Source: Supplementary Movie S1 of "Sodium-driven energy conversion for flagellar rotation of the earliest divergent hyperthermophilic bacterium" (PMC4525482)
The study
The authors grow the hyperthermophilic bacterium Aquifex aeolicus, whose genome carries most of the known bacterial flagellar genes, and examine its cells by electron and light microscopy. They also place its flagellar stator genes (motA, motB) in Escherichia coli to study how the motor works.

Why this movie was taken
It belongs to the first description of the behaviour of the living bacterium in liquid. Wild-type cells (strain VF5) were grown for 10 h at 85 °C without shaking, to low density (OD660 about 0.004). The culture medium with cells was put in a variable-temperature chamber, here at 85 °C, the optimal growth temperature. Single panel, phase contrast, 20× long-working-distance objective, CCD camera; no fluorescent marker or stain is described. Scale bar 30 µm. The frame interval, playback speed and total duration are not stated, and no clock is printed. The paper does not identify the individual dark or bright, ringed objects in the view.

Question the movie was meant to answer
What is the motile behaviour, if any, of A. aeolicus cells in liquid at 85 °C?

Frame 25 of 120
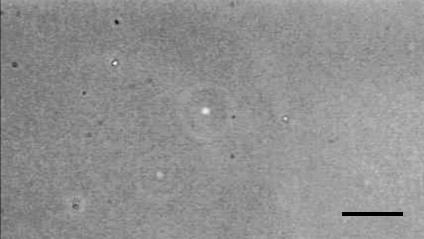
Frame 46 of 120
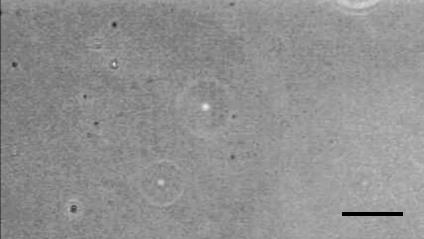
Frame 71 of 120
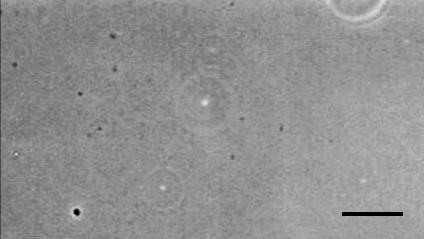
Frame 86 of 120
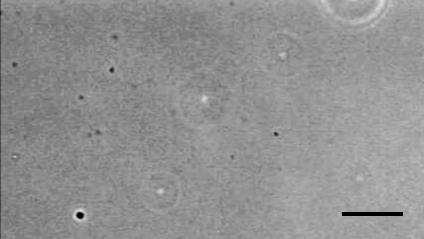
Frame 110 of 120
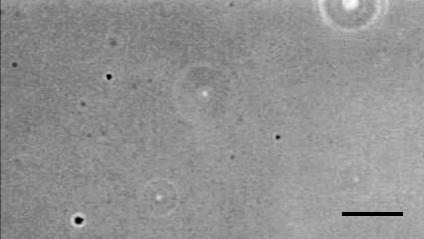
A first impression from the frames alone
The swimmer holds its heading far better than a bare rod should in water at 85 °C, which hints at a long trailing filament. Seen: by eye on the contact sheets the in-plane heading turns by only about 15–25° between its early stretch (frames 28–41) and late stretch (frames 82–99), in one gentle arc. Established: rotational diffusion falls roughly with the cube of length, and hot water is about a third as viscous as at room temperature. Inference: a bare rod about 3 µm long would have a rotational diffusion coefficient of order 0.5 rad²/s. At video rate its heading should then wander by well over a radian during this run. An object effectively 8–10 µm long, meaning body plus filament, would wander only a few tenths of a radian, close to what is seen. The non-swimming rod right of centre reorients within about 10 frames and acts as a control in the same liquid. Path straightness may thus be indirect evidence for the invisible flagellum.

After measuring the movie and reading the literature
One hot-water bacterium swam straighter than expected
In one movie at 85 °C, the one Aquifex cell seen swimming kept its course across 171 µm, while non-swimming cells in the same liquid were turned at random by heat; its unseen flagellum probably steadied it, as already proposed for other bacteria, but that cause was not tested here.

What could not be tested comes first. The cause would need swimmers compared with cells lacking or unable to turn their flagella, many tracks in depth, and filament lengths. None is available, and only 1 swimmer was found in the 1 Aquifex movie.

That swimmer is nonetheless steady. Between frames 28 and 102 it crosses 171 µm and stays within 4.2 µm of a straight line. Its heading differs by 13° between early and late stretches, less than the first reader judged by eye. It is not one arc: the direction weaves to either side and returns, changing by about 9° whether one waits 10 or 60 frames. Dust is fixed and neighbours drift slowly and independently, so flow and stage motion are excluded.

Passive objects in the same liquid turn more. Of five tried, two gave ample data and agree, turning by about 0.07 rad² per frame. One with fewer data turned at half that rate or less, a larger round one far less, and one gave almost nothing. At video rate the best rod turns as theory predicts for a bare body 2 µm long. That rate is inferred from Brownian displacement, interlace combing and the published speed; out-of-focus objects would suggest a shorter interval.

In simulations a bare 3 µm body swims this straight in 0.1% of 1,500 runs, and a faster-turning body in none; slow turners, equivalent to rods of about 10 µm or longer, do so in 15-47%. Two results go against a neat reading. Half-run headings alone would allow a bare body in 6%, and short-lag weaving is larger than very slow turning predicts. Selection of a handsome run cannot be excluded either. I put flagellar drag at about 65% and do not take the path as a measure of filament length.

The paper reports that most cells swim linearly and explains it by absent switching genes. That accounts for missing active turns, not for resistance to thermal turning. Its electron micrograph shows a body about 1.5 µm long and a filament that leaves the picture; Fig. 3 gives speeds only. The other movies opened show slow E. coli and cannot repeat the test.

The mechanism is known. The nearest paper opened cites Mitchell's proposal that flagella steady runs, and partly supports it in E. coli. What remains new is a single, unreplicated example at 85 °C: a confirmed observation with a plausible, familiar and here untested cause.

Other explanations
1) Chance and choice of a fine run by the authors: cannot be excluded with 1 swimmer; easily accounts for a body with a short filament, hardly (0.1%) for a bare 3 µm body. About 15%. 2) Long body: apparent length mostly 3.0-3.4 µm, inflated by combing and blur; a 4 µm body has Dr 0.25, between the simulated values giving 2% and 0.1%. About 10%. 3) Hidden turning in depth: contrast passes from dark to ringed, so depth changes; the simulation includes projection, but true 3D turning is unmeasured. About 5%. 4) Frame interval much shorter than video rate: speaks against Brownian displacement of dark objects and published speed, though ringed objects give 0.012-0.019 s; a 60 Hz clock would double the Dr limits and shorten the inferred length, but not alter the swimmer/control comparison. About 5%. 5) Flow: rejected. 6) Body spin averaging out built-in curvature may explain the weaving; it does not remove thermal turning.

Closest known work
PMC5435708 (opened, keyword passages) is nearest: it cites Mitchell's hypothesis that flagella stabilise runs by lengthening the cell, and in E. coli finds run time constants above bare-ellipsoid predictions, most for short cells, but below Mitchell's model. Left as new here: only one example, in Aquifex at 85 °C, beside passive objects in the same liquid. PMC9069135 (opened): B. subtilis swimming up to 66 °C, long straight runs and helices; no flagellar-stabilisation test in the passages read. PMC6126814 (opened): hook length affects directional persistence in Salmonella. PMC4525482 (source, opened): linear swimming and filament, not linked through Brownian turning. PMC5064287 (abstract only): thermophilic spirochete motility.

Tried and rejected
Single gentle arc: rejected, headings alternate in sign. Helical path: only a weak 15-19 frame component, untestable with about four cycles and defocus noise. Drift or stage shake: rejected. Second swimmer: none found; the same search recovered the known one in pieces, and could miss faint cells. E. coli as control: body-angle changes measured, but slow swimmers and different optics make comparison unsound. Exact frame rate from combing: offset 1-2 px, blurred by resizing, does not fix the rate. First simulation crashed and was repeated.

